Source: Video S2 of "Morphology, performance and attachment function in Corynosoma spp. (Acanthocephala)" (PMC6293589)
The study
The authors compare body shape and muscle arrangement in 13 species of Corynosoma, thorny-headed worms that live attached in the gut of marine mammals, and film live worms of two species to link muscles to movement. The body has a hooked, retractable proboscis on a neck, an inflated, spiny foretrunk, and a narrower hindtrunk.

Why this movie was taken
It is one of three videos of C. australe cystacanths (sexually immature larvae, shaped like adults but more transparent) taken from Argentine hake. Live, detached worms were put in a Petri dish with 0.9% saline, untreated and unstained, and filmed with a camera on a stereomicroscope (20-40x) in transmitted light. There are no markers: dark and light areas only show how much light passes through the body. Single view; one worm is visible in the first and last frames. Its sex, the frame interval and the playback speed are not stated. No scale bar is in the frames; the caption refers to figures with 1 mm bars.

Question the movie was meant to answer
How do the proboscis, foretrunk and hindtrunk of a live worm move and change shape over time, and are their movements related?

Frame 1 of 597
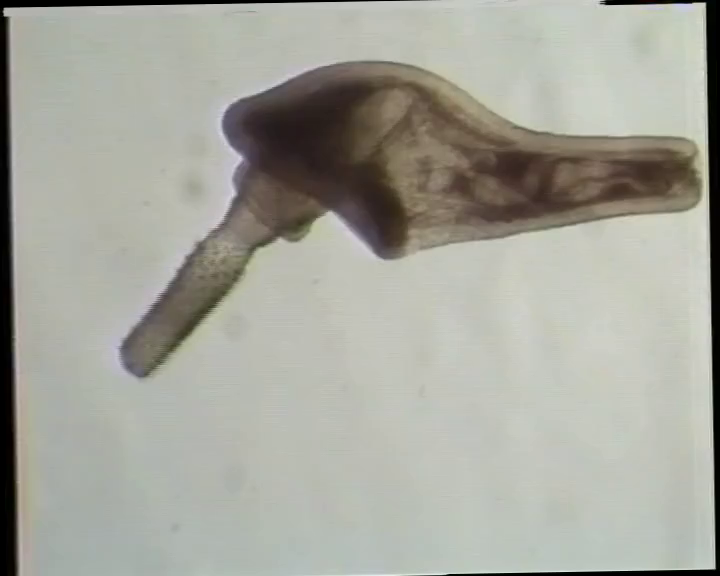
This thorny-headed worm has no gut. It absorbs food through its body wall and holds on to its host with a hooked proboscis and a spiny foretrunk. In acanthocephalans generally, muscle squeezing the fluid-filled proboscis receptacle forces the proboscis to turn inside out, and retractor muscles running inside it pull the tip back in. Circular and longitudinal muscles in the trunk wall act on the body-cavity fluid, so shortening one region can swell or stretch another. In a host, *Corynosoma* also presses its foretrunk against the gut as a spiny disc. With no gut wall to grip here, the movie can test whether proboscis, foretrunk and hindtrunk move independently or in a linked sequence.

At this moment the proboscis is everted, apparently fully: it projects as a straight cylinder, its hooks roughening the edges and stippling the surface. The neck emerges at a steep angle to the hindtrunk, probably toward the ventral side, with a fold of wall gathered at its base. The foretrunk is broad and inflated; its dark band probably reflects thick or folded wall and muscle, since nothing is stained. The hindtrunk is extended and narrow, its paler wall surrounding denser internal tissues. One frame cannot show which muscles are active.

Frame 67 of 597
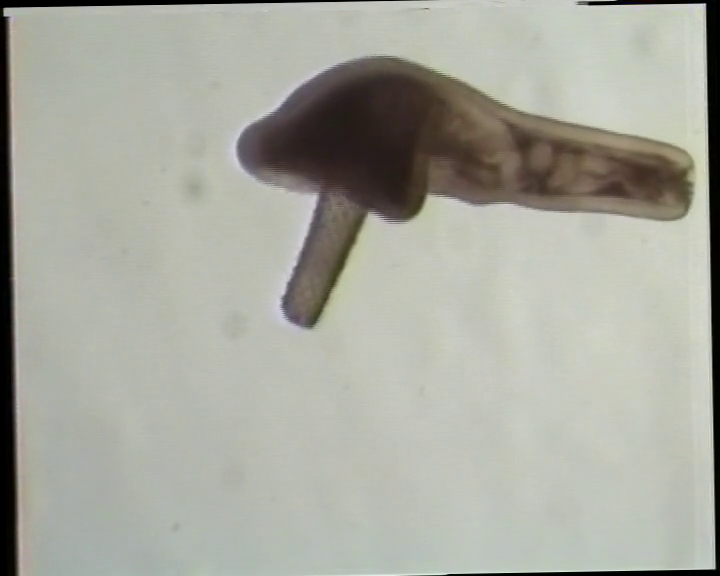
The worm pulls in its neck without inverting its proboscis, then reshapes the foretrunk, so these are separable movements. The proboscis first swings tailward on the ventral side until about frame 18, then swings forward again, and by about frame 23 the neck has disappeared into the foretrunk. The proboscis keeps its blunt tip and outward hooks and shows no dark inverted core, but by about frame 36 its exposed part is roughly a third shorter; some of that length shows again by frame 67. Its base has probably sunk with the neck, although tilt toward the viewer could also shorten it. Neck retractors may therefore pull the whole unit inward while the proboscis's own retractors stay relaxed.

As the neck enters, the foretrunk rounds up and its pale rear space darkens, probably because the incoming neck and receptacle displace fluid and tissue there. More slowly, from about frame 34, the foretrunk flares into a flatter, mushroom-like disc: its front rim spreads, and its rear rim folds out over a cleft beside the hindtrunk. Trunk-wall muscles and continued neck retraction could both shape this. On a gut wall, it would press the spiny disc against tissue around the anchored proboscis. The hindtrunk tilts slightly but shows no obvious shortening.

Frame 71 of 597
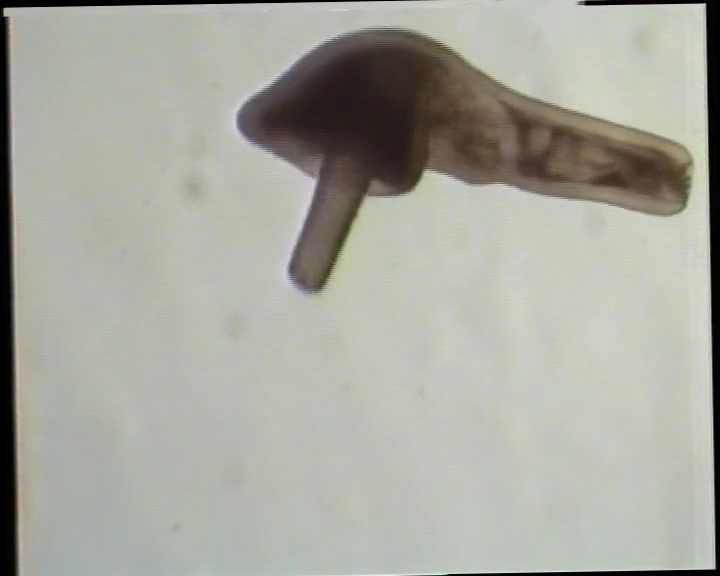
The worm swings its front end toward its dorsal side while keeping the neck retracted and the proboscis everted. The tail barely moves, so foretrunk and proboscis sweep together around the rear of the hindtrunk, which tilts without clear shortening. Debris in the dish stays still, so this is the worm's own movement or a roll, not the dish being shifted. Dorsal longitudinal muscles in the trunk wall could produce the swing.

The foretrunk also appears to turn slightly about its long axis. Its ventral face comes into view, with the proboscis base overlapping it and a pale far rim showing behind, so part of its apparent reshaping is a change of view. The dip behind the front rim flattens and the rim narrows, which may be real wall movement as well.

The proboscis keeps its blunt tip and changes little in exposed length. Its hooks look fainter, probably because it moved or left focus, so this is not evidence of inversion. Without a wall to grip, the anchored-looking posture simply travels with the body.

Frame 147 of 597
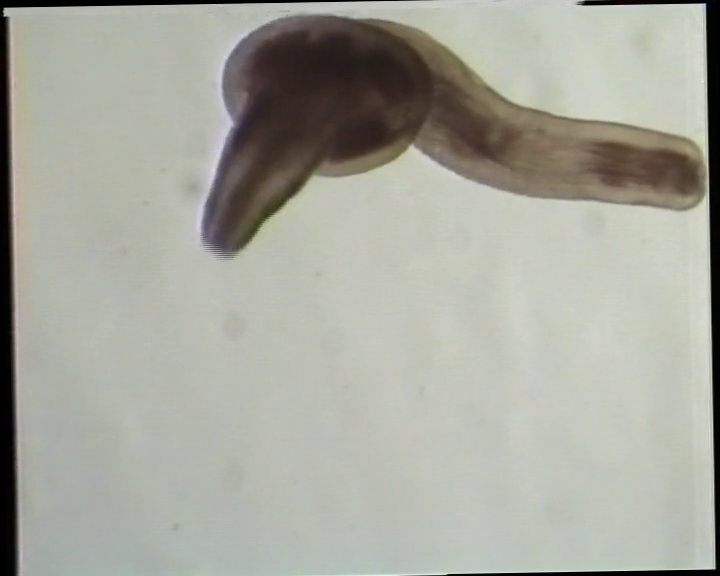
The worm now inverts its proboscis, then pushes its front end out again. A dark dimple appears at the tip just after the swing, and by frame 84 the exposed proboscis is less than half as long and dark inside, as expected if its retractor muscles are pulling the tip inward and doubling the wall; withdrawal of the base may add to the shortening. By frame 96 nothing projects. The neck was already inside, so withdrawal runs in two steps: neck first, proboscis second.

The front end stays hidden until about frame 134, while the foretrunk relaxes from a flared disc into a rounded bulb, although rolling may exaggerate this. A pale, grainy zone opens beneath its ventral front wall, then narrows as dark tissue moves toward that wall just before emergence. The hindtrunk bends and lengthens slightly, and its crumpled internal tissues straighten into lengthwise bands.

From about frame 135 a dark, wrinkled mass pushes out, and by frame 147 it is a broad, tapering cone. It is probably the front of the foretrunk unfolding, with the neck near its tip; dark strands inside could be the receptacle, retractors and still-inverted proboscis. Trunk-wall contraction may raise fluid pressure to push it out. The foretrunk's rounding before re-emergence suggests coordination, but does not prove it.

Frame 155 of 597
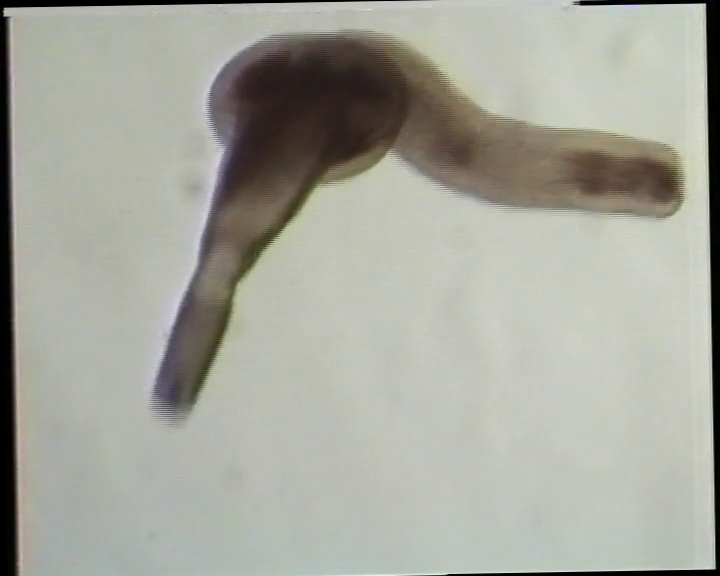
The worm now turns its proboscis out from the tip of the cone. A short, dark knob appears first, then lengthens into a narrow cylinder beyond a pale waist. The waist is probably the true neck: in adult *C. australe* the neck is less than half the proboscis length [PMC5628790], so the much longer cone behind it is probably mostly unfolded anterior foretrunk. The dark core clears from the base outward, until mainly the tip stays dark. This fits eversion: wall rolls outward at the advancing tip while the still-inverted sleeve inside shortens. The dark strands in the outer cone also clear, as expected if inverted proboscis has moved forward. The dark tip suggests eversion is unfinished, although motion blurs the hooks there.

Most of the extension takes about seven frames, faster than the earlier withdrawal. The body behind the cone shifts as a whole but barely changes shape, so no large trunk squeeze accompanies it. The receptacle's muscular wall is probably driving fluid into the proboscis as its retractors relax, the cone having already been extended. Foretrunk front and neck, then proboscis, thus emerge in sequence.

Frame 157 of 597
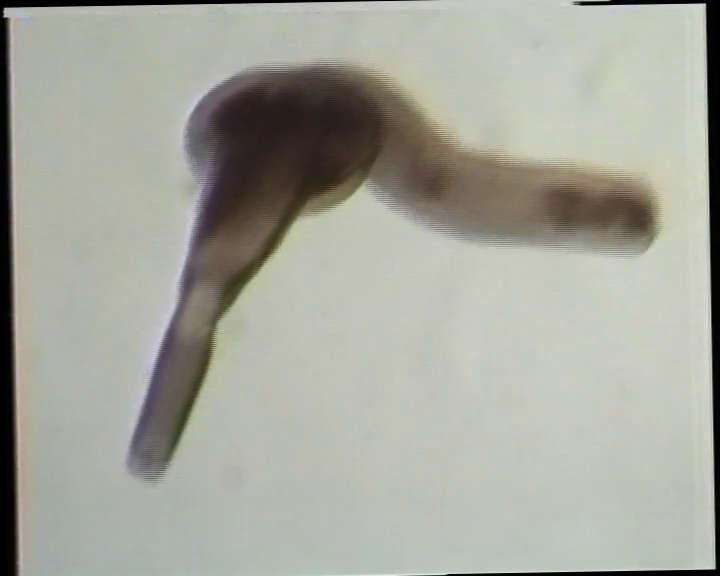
The proboscis is completing, or nearly completing, its eversion. It lengthens a little further beyond the pale neck, and the dark plug that marked its tip at frame 155 thins at frame 156 and is largely gone by frame 157. That is what should happen as the last inverted wall rolls out: the doubled wall at the tip becomes a single layer around fluid, so more light passes. The receptacle's muscular wall is probably still supplying the pressure, with the proboscis retractors paid out. Motion blur hides the apical hooks, so full eversion is likely but not certain.

The cone behind the neck keeps its taper, and neither the rest of the foretrunk nor the hindtrunk clearly changes shape. This supports the earlier view that the last stage of extension is driven locally, without a large trunk squeeze. The worm's shift as a whole is probably the dish moving rather than locomotion, because background debris travels with it.

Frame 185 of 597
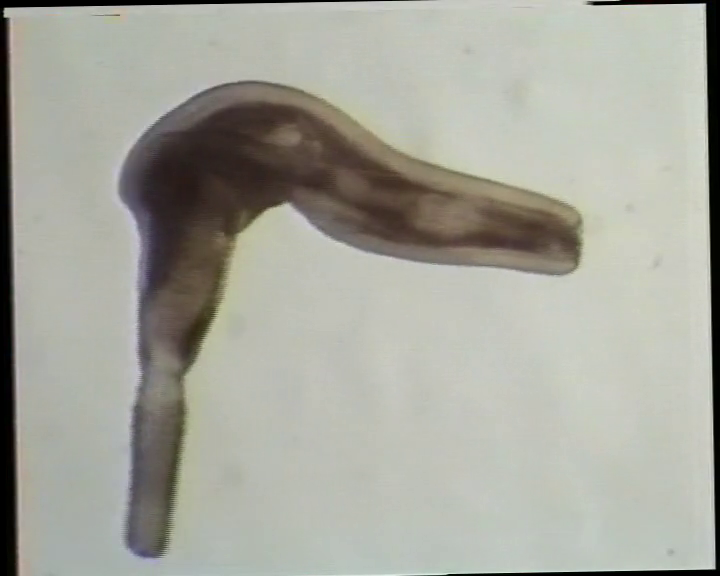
The worm holds its proboscis out while the inflated foretrunk relaxes and straightens into line with the hindtrunk. The proboscis keeps its length after frame 162, and outward hooks become clear along its sides, supporting the earlier reading that eversion was essentially complete. Meanwhile the cone behind the neck lengthens somewhat and its base blends into the rest of the foretrunk, as expected if the cone is unfolded foretrunk wall.

From about frame 166, the foretrunk's rounded rear rim, which overlapped the hindtrunk, flattens and unfolds; by frame 185 the two form one smooth arch. As this happens, dark internal tissue spreads from the foretrunk backward along the hindtrunk as lengthwise bands around paler gaps. Relaxing foretrunk muscles probably let body-cavity fluid and organs redistribute. A roll toward side view may exaggerate the change, and sharper focus explains some of the added detail.

The proboscis therefore stays everted while the foretrunk loses its bulb shape, so holding it out does not require an inflated foretrunk. Its pressure is probably maintained by the receptacle, with the retractors relaxed.

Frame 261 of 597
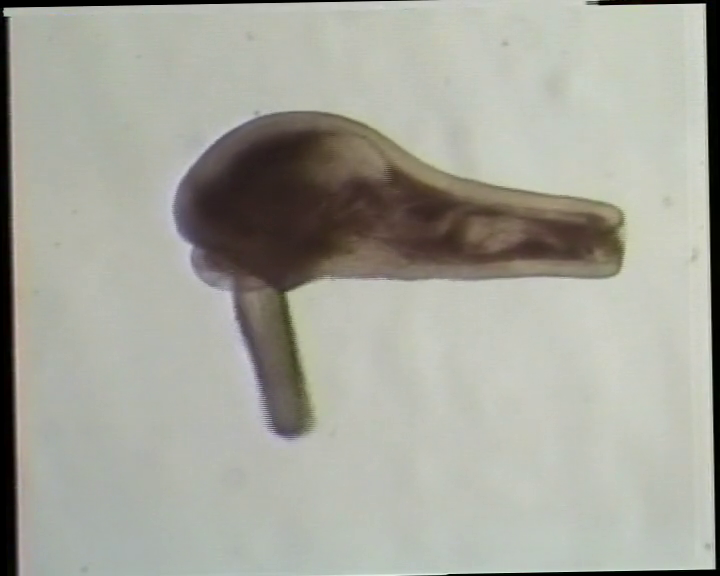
The worm repeats its first manoeuvre: it holds the front end out, then draws the front of its foretrunk and its neck inward while the proboscis stays everted. Until about frame 236 cone, neck and proboscis remain extended, and a dark oblique band becomes distinct inside the foretrunk, running from near its front toward the ventral wall. This may be receptacle and retractor muscle, although a slight roll or an overlapping wall fold could contribute.

By frame 248 the cone has shortened and its sides are crumpled into folds, so the foretrunk wall is telescoping behind a neck that still shows; the band looks shorter and thicker, as contracting retractors would. By frame 261 the neck is inside too, leaving a pale wall fold around the proboscis base. The proboscis keeps nearly its full exposed length and tilts toward the tail, so its own retractors probably stayed slack.

The foretrunk again swells into a dome and its pale space fills with dark tissue, supporting the idea that the incoming front end displaces fluid and organs. The hindtrunk shows no clear shortening, so the movement is largely confined to the front end.

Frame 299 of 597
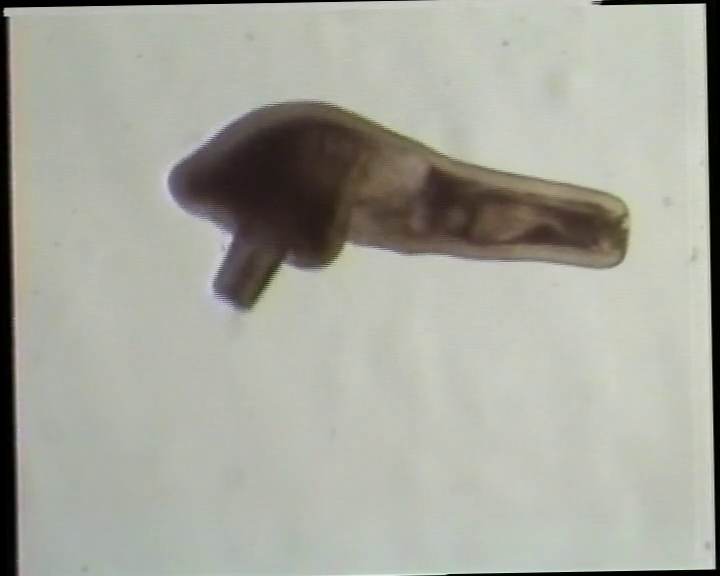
The worm repeats the sequence seen in the first cycle: with the neck already inside, it flares the foretrunk into a disc, then starts inverting its proboscis. From about frame 274 to 286 the foretrunk's ventral rear rim bulges into a lobe behind the proboscis, and by frame 299 its front rim juts forward. Dark tissue draws into the disc, leaving a paler gap ahead of the hindtrunk organs, probably because foretrunk muscles and neck retractors pull wall and tissue together.

The proboscis swings forward early and, by frame 286, has lost roughly a third of its exposed length without a clear dark core, probably by sinking at its base, as in the first cycle. After frame 286 what remains shrinks by about half, and a dark core appears at the tip and then spreads toward the base. That reverses the pattern seen during eversion, so its retractors are probably pulling the tip inside. The hindtrunk only tilts.

This repeat suggests coordination without fixed coupling.

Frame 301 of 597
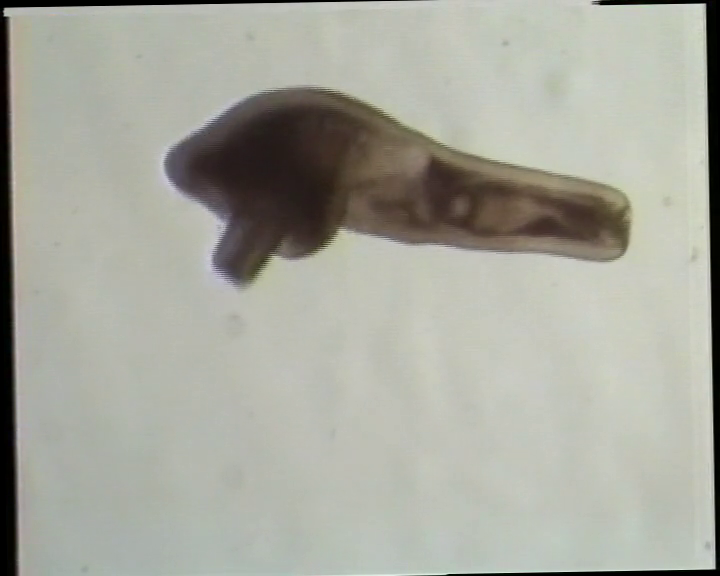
The worm keeps inverting its proboscis, at roughly the pace seen just before. Even allowing for the whole body's shift and tilt, the exposed part loses perhaps a tenth of its length. The pale lengthwise strip that separated its dark core from the tailward wall dims at the same time. This fits the retractors drawing the tip inward, so that inverted wall fills more of the shaft and blocks more light, although motion blur and some sinking of the base could add to it.

The foretrunk holds its flared shape, with front rim and rear lobe still projecting. The lobe's edge beside the proboscis becomes paler, probably because tissue inside it shifts or a thin wall fold turns into view. The hindtrunk does not measurably shorten. Its small internal changes could come from a slight roll.

Over this step, the proboscis therefore retracts without an obvious trunk contraction, supporting local retractor action while the disc stays spread.

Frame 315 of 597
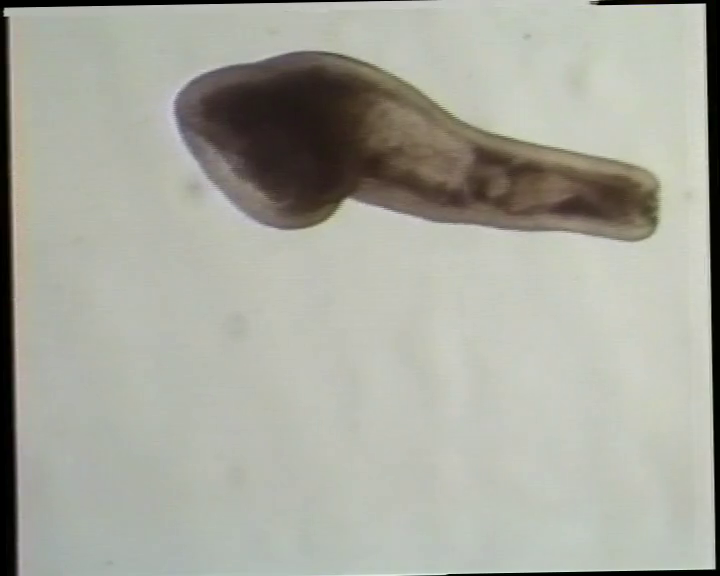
The worm finishes withdrawing its proboscis, and the foretrunk closes smoothly over the place where it stood. The exposed shaft shrinks to a dark stub by frame 306, is only a low bump at frame 308 and is gone by about frame 310. Retractor muscles have probably drawn the last hooked wall inside, while neck retractors sink the base; the silhouette cannot separate their shares. From its start after frame 286, withdrawal again takes longer than the rapid eversion.

As the stub disappears, the notch between front rim and rear lobe fills, leaving one oblique, gently curved face by frame 315. A pale margin widens beneath it, probably body wall and fluid, while dark tissue, likely including the withdrawn neck and proboscis, stays packed behind. The pale space farther back also lengthens slightly, suggesting displaced fluid or organs, although a small roll could contribute. The hindtrunk does not shorten. As in the first cycle, foretrunk reshaping accompanies full withdrawal.

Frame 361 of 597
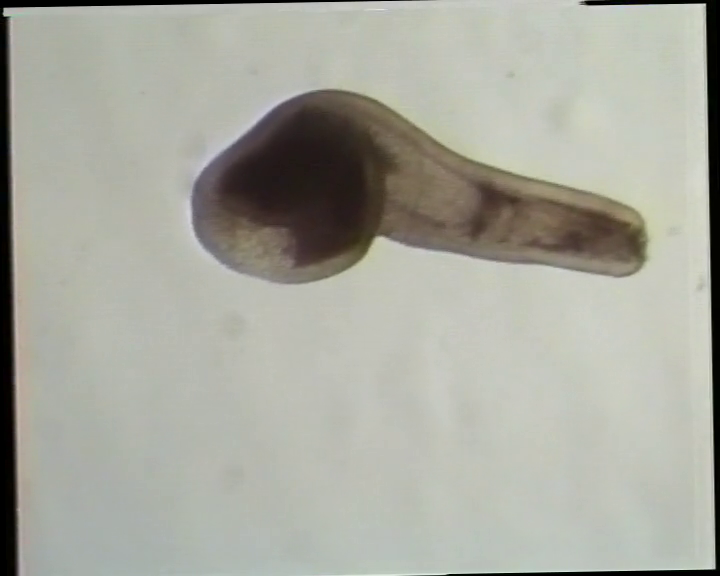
The worm keeps neck and proboscis inside while its foretrunk changes from an oblique wedge into a rounded bulb, as it did while hidden in the first cycle. The slanting front face bulges outward, and the foretrunk becomes slightly deeper and longer. A pale, grainy zone opens beneath its ventral front wall, mostly by frame 338, and enlarges slowly afterward. Body-cavity fluid is probably collecting there, although the graininess suggests fine muscle strands or wall tissue as well. Dark tissue, likely including the withdrawn front end and its muscles, packs toward the dorsal side and rear.

A dark tongue extends tailward from this mass by about frame 330, then shrinks back by frame 361, so internal tissue keeps shifting while nothing projects. The ventral rear rim again overhangs the hindtrunk, whose exposed part looks somewhat shorter. Slight hindtrunk contraction could push fluid forward, but the overhang and a small roll could produce the same appearance. The repeated rounding may prepare pressure for re-emergence, although no eversion has begun.

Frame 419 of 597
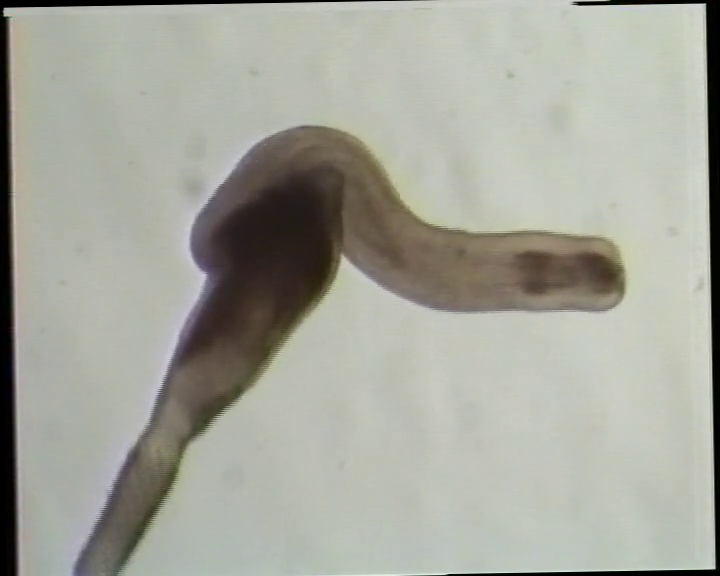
The worm pushes its front end out again, foretrunk front and neck first and proboscis second, repeating the order of the first cycle. Just before emergence, by frame 380, dark tissue advances into the pale ventral space and the foretrunk becomes a fuller oval. A dark patch in the hindtrunk also shifts forward, then spreads into lengthwise strands by frame 390. Trunk-wall contraction is probably driving fluid and organs forward, although the hindtrunk does not clearly shorten.

The cone starts to emerge at about frame 386, wrinkled, and is smooth with a dark core by frame 400. A hooked knob pushes beyond it from about frame 403 and lengthens mostly by frame 410, its dark core clearing from the base outward as receptacle pressure rolls out the inverted wall. The last dark plug shrinks to a spot by frame 412 and is almost gone by frame 416, just before the tip leaves view, so this eversion too was nearly or fully completed.

As dark tissue enters the cone, the foretrunk's rear rim unfolds and the trunk arches ventrally. The rear of the foretrunk thus seems to empty partly into its unfolding front, strengthening the case for hydraulic coupling during this first step.

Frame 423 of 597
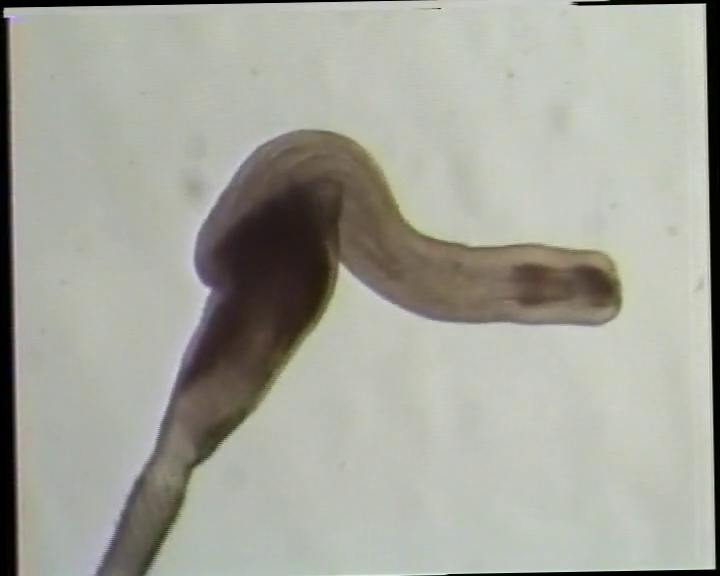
The worm keeps settling its extended front end and curls slightly further toward its ventral side. The front cone and the tail both move steadily past still background specks, while the foretrunk's arched back moves much less, so this is the worm bending rather than the dish drifting. Ventral longitudinal muscles in the trunk wall could tighten the arch.

The dark tissue inside the foretrunk also moves forward with the cone, leaving slightly more pale space behind it under the arched wall. This continues the shift that accompanied the cone's emergence and modestly supports the idea that receptacle, muscles and fluid move into the unfolded front. The hindtrunk keeps its length, and the dark organs near its tail hold their place, so the shift appears limited to the front half.

The visible proboscis shaft stays pale and hook-patterned, consistent with everted wall and no dark inverted core in that part. Its tip remains out of view.

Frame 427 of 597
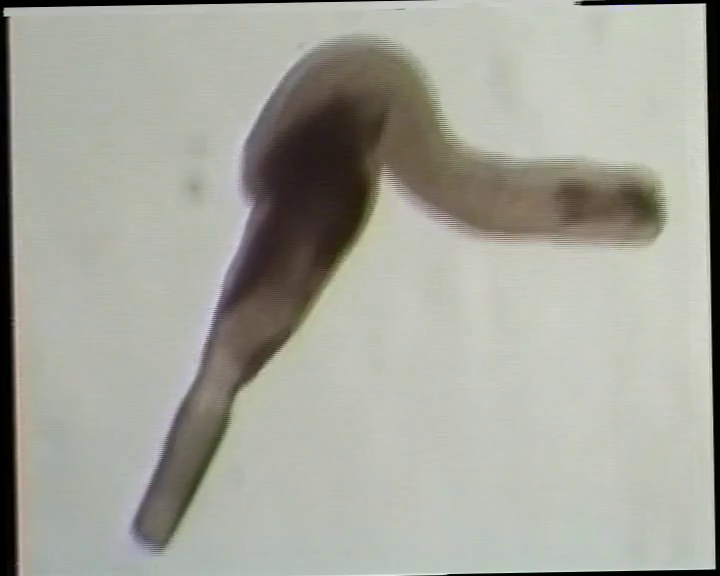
The worm holds its extended posture while the dish is probably moved, bringing the whole proboscis into view. Foretrunk, front cone and tail travel almost equally, with the arch, tissue outlines and dark organs near the tail keeping their arrangement. This is transport rather than a new muscle movement.

The proboscis can now be checked: from about frame 425 its free end is visible, a straight shaft ending bluntly beyond the pale neck. The shaft is evenly pale, without the dark plug that marked unfinished eversion, so it is fully or nearly fully everted, as it seemed just before the tip left view. Blur hides the apical hooks and could mask a short inverted remnant. Receptacle pressure is probably holding the proboscis out with its retractors slack, again alongside a foretrunk that is arched rather than ballooned.

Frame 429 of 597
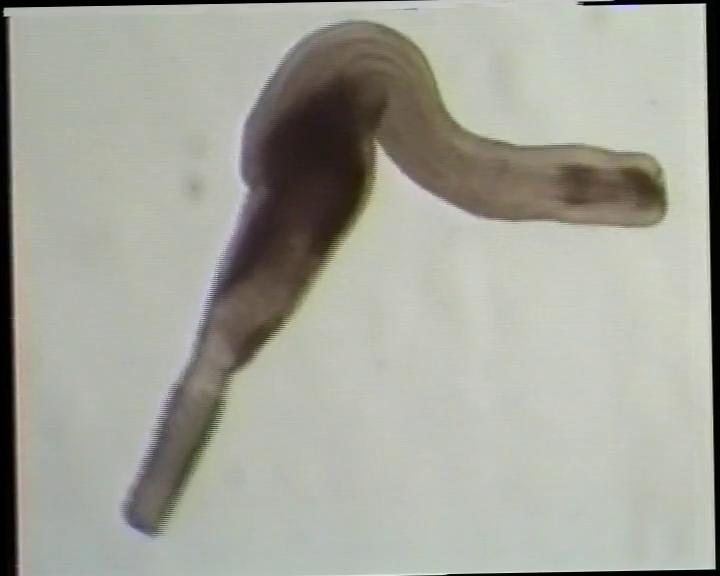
The worm keeps its proboscis fully or nearly fully out while its front cone starts to swing back slightly toward the dorsal side, opening a little of the ventral curl from frame 423. At first the whole body still shifts together, which is again probably transport. By frame 429 the trunk has almost settled, but cone, neck and proboscis continue moving sideways, away from the hindtrunk. Relaxing ventral muscles or tightening dorsal ones at the front could do this, although drag on a freely hanging front end is also possible. The exposed length barely changes and no dark core appears, so the proboscis retractors probably remain slack.

With the trunk steadier, fine curved lines become visible along the bend between foretrunk and hindtrunk. They follow the body's length and may be longitudinal muscle bundles or small wall folds. Sharper imaging reveals them, so they do not by themselves show a new contraction. The dark foretrunk tissue and hindtrunk organs keep their arrangement.

